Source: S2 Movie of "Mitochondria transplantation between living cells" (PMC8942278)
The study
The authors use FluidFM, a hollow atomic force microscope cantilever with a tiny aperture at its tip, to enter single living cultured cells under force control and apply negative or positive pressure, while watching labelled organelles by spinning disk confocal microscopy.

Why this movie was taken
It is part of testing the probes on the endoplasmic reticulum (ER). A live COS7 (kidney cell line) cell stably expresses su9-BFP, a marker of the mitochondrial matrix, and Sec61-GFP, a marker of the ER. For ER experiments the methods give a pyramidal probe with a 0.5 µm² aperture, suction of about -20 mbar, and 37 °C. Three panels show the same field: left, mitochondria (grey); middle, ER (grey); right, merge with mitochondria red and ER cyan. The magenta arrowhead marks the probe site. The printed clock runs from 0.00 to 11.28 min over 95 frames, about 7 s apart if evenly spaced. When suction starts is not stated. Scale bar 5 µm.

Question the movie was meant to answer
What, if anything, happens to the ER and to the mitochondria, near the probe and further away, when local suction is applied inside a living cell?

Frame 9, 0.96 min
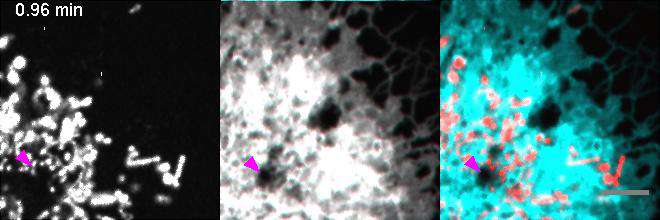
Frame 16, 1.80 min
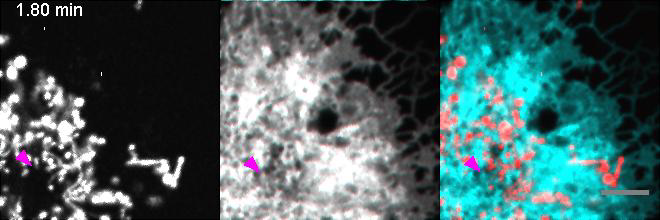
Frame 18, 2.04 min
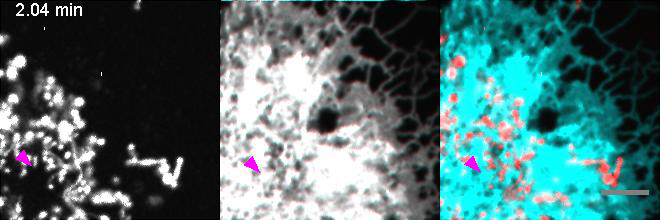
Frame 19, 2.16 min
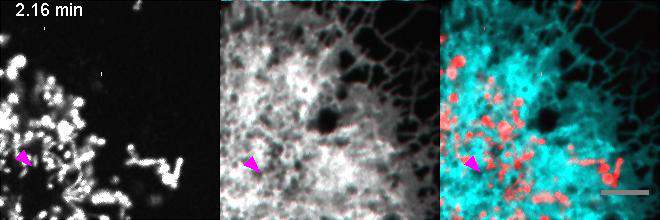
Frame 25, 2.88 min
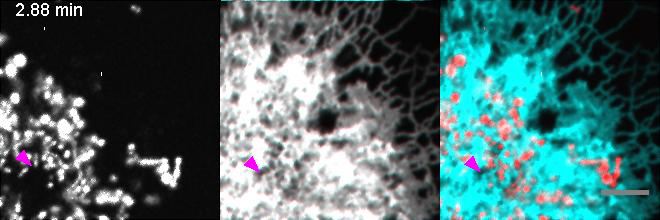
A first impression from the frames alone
ER refill at the probe and a field-wide drop in mitochondrial jostling occur almost together. Seen: the first Sec61-GFP clearing persists until 1.56 min, shallows in one 7 s step at 1.68 min and is nearly closed by 2.04 min. My earlier note measured mitochondrial displacement falling from about 0.09 to 0.04 µm per 7 s from 1.80 min, including mitochondria far from the tip. Peripheral ER keeps remodelling, so the cell is not globally frozen. Established: Miro-dependent motor arrest by calcium is known in neurons. Inference: a change in probe contact or pressure could release the ER and also stop vibration or drag. Calcium entry or release could arrest mitochondria selectively. The near-coincidence suggests a whole-cell response to a local perturbation, but this is one event in one cell.

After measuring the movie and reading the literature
Mitochondria briefly slow around a cell-piercing probe
In one cell, as the gap that a probe had made in the endoplasmic reticulum filled back in, mitochondria within about 20 micrometres abruptly moved at about half their earlier speed or less for about a minute; the cause was not measured, but mitochondria slow in a similar way in the same paper's two movies in which calcium enters the cell.

This is one event in one cell, with no calcium sensor and no pressure or force record, so its cause is not established.

The first reader saw two things together: endoplasmic reticulum (ER) refilled the clearing at the probe, and mitochondria stopped jostling. Both are there. ER signal at the tip, about 0.4 of its surroundings from 0.48 to 1.56 min, rises to 0.57, 0.75 and 0.98 in the next three frames. Mitochondria slow in one step between 1.68 and 1.80 min. Noise, exposure and shared image shift do not explain it.

The wide view of the same cell, S3 Movie, narrows the claim. Within 12 µm of the tip mitochondria fall to about 0.4 of their earlier displacement, at 12-20 µm to about half, and further out to about 0.8, later. Over longer lags there is no slowing beyond 25 µm. No split at 18 later times reproduces the size or gradient. Motion partly returns within about a minute. ER elsewhere slows modestly, without a gradient. Near-tip motion is low again late in the movie, so this is not the only slow period.

Vibration ending is unlikely, because earlier motion was no greater near the tip. The paper's calcium movies give an indirect test. Mitochondria slow when calcium rises in 2 of 2 movies (S8, S9); in S9, patches outside the calcium-responding cell, in the same frames, do not slow. In 2 of 2 movies without a rise (S7, S10) there is no comparable fall near the tip. Those are three U2OS cells with different probes. The match is imperfect: motion in S9 does not follow calcium closely, S8 drifts down before its rise, and baselines are short.

The authors say the mitochondrial network 'remained unperturbed', apparently meaning shape and extraction; I found no motility measurement in the passages read. S3 Fig draws the cantilever only from 1:48, the frame of the slowing. Insertion or suction may have begun then, so mechanical clamping is the main rival.

The nearest precedent that I opened is Wales and colleagues: AFM tips above 50 nN raise calcium, INF2 builds actin on the ER, and organelles halt within seconds and resume within minutes. The example set point here is 80 nN. A milder, local version is the likeliest reading, at about 55%; actin versus motor arrest is untested. What is left as new is the coincidence with ER refill, the fall-off with distance and the weak ER response, each in one cell. Its main use is as a caution that 'unperturbed' here does not cover movement.

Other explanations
1. Mechanical clamping: full insertion, a deeper push, or onset of suction put the cytoplasm under tension (25%). For: S3 Fig draws the cantilever box only from 1:48, the frame of the slowing; grading with distance; low near-tip motion again late. Against: insertion or suction in S7 and S10 brings no comparable slowing. Untested: pressure and force traces.

2. Vibration, drag or suction from the tip drove the earlier motion and stopped (12%). For: simultaneous with the ER change. Against: earlier motion was not higher near the tip (0.053 µm within 6 µm, 0.067-0.073 elsewhere) and it accumulates over 7 frames.

3. Chance coincidence of two independent events (5%). One event cannot exclude it.

4. Imaging artefact: jitter, focus, exposure, saturation (3%). Stable noise, fixed bright pixels, small shared shift and the gradient argue against.

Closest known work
Nearest, opened: PMC5140269 (Wales 2016, eLife, CaAR; passages). Pointed AFM tips above 50 nN, laser wounds or ionomycin raise Ca2+; INF2 builds actin on the ER; motion of lysosomes, mitochondria and ER halts within seconds and resumes within minutes. Same: AFM tip, transient slowing or halt of mitochondria. Differs: MCF-7/HeLa, no suction. Left as new: coincidence with ER refill at the tip, the fall-off with distance (not seen in the passages read), and weak slowing of the ER, each in one cell.
PMC7044169 (passages opened): wounding, Ca2+ and MIRO-1 cause mitochondrial fragmentation in C. elegans, not arrest.
PMC3767916 (abstract opening only): Ca2+ and Miro regulate axonal mitochondrial transport.
PMC11245118 (abstract opening only): INF2 and organelle movement.
PMC8942278 (source; passages opened): no arrest reported in them.

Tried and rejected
Rigid shift or jitter: too small and removed. Exposure, noise and brightness: the brightness step is at frame 7, not 16. Splits at 18 later times: none reproduces the drop or gradient. Uniform field-wide drop: rejected; graded, and absent beyond 25 µm at 7-frame lag. ER untouched: rejected, ER slows modestly. Mitochondrial rounding as a calcium sign: aspect ratio has no step at frames 15-16; near-tip values are noisy and dip at frames 21-26 (1.49-1.54), so the beading I noticed by eye is not used.

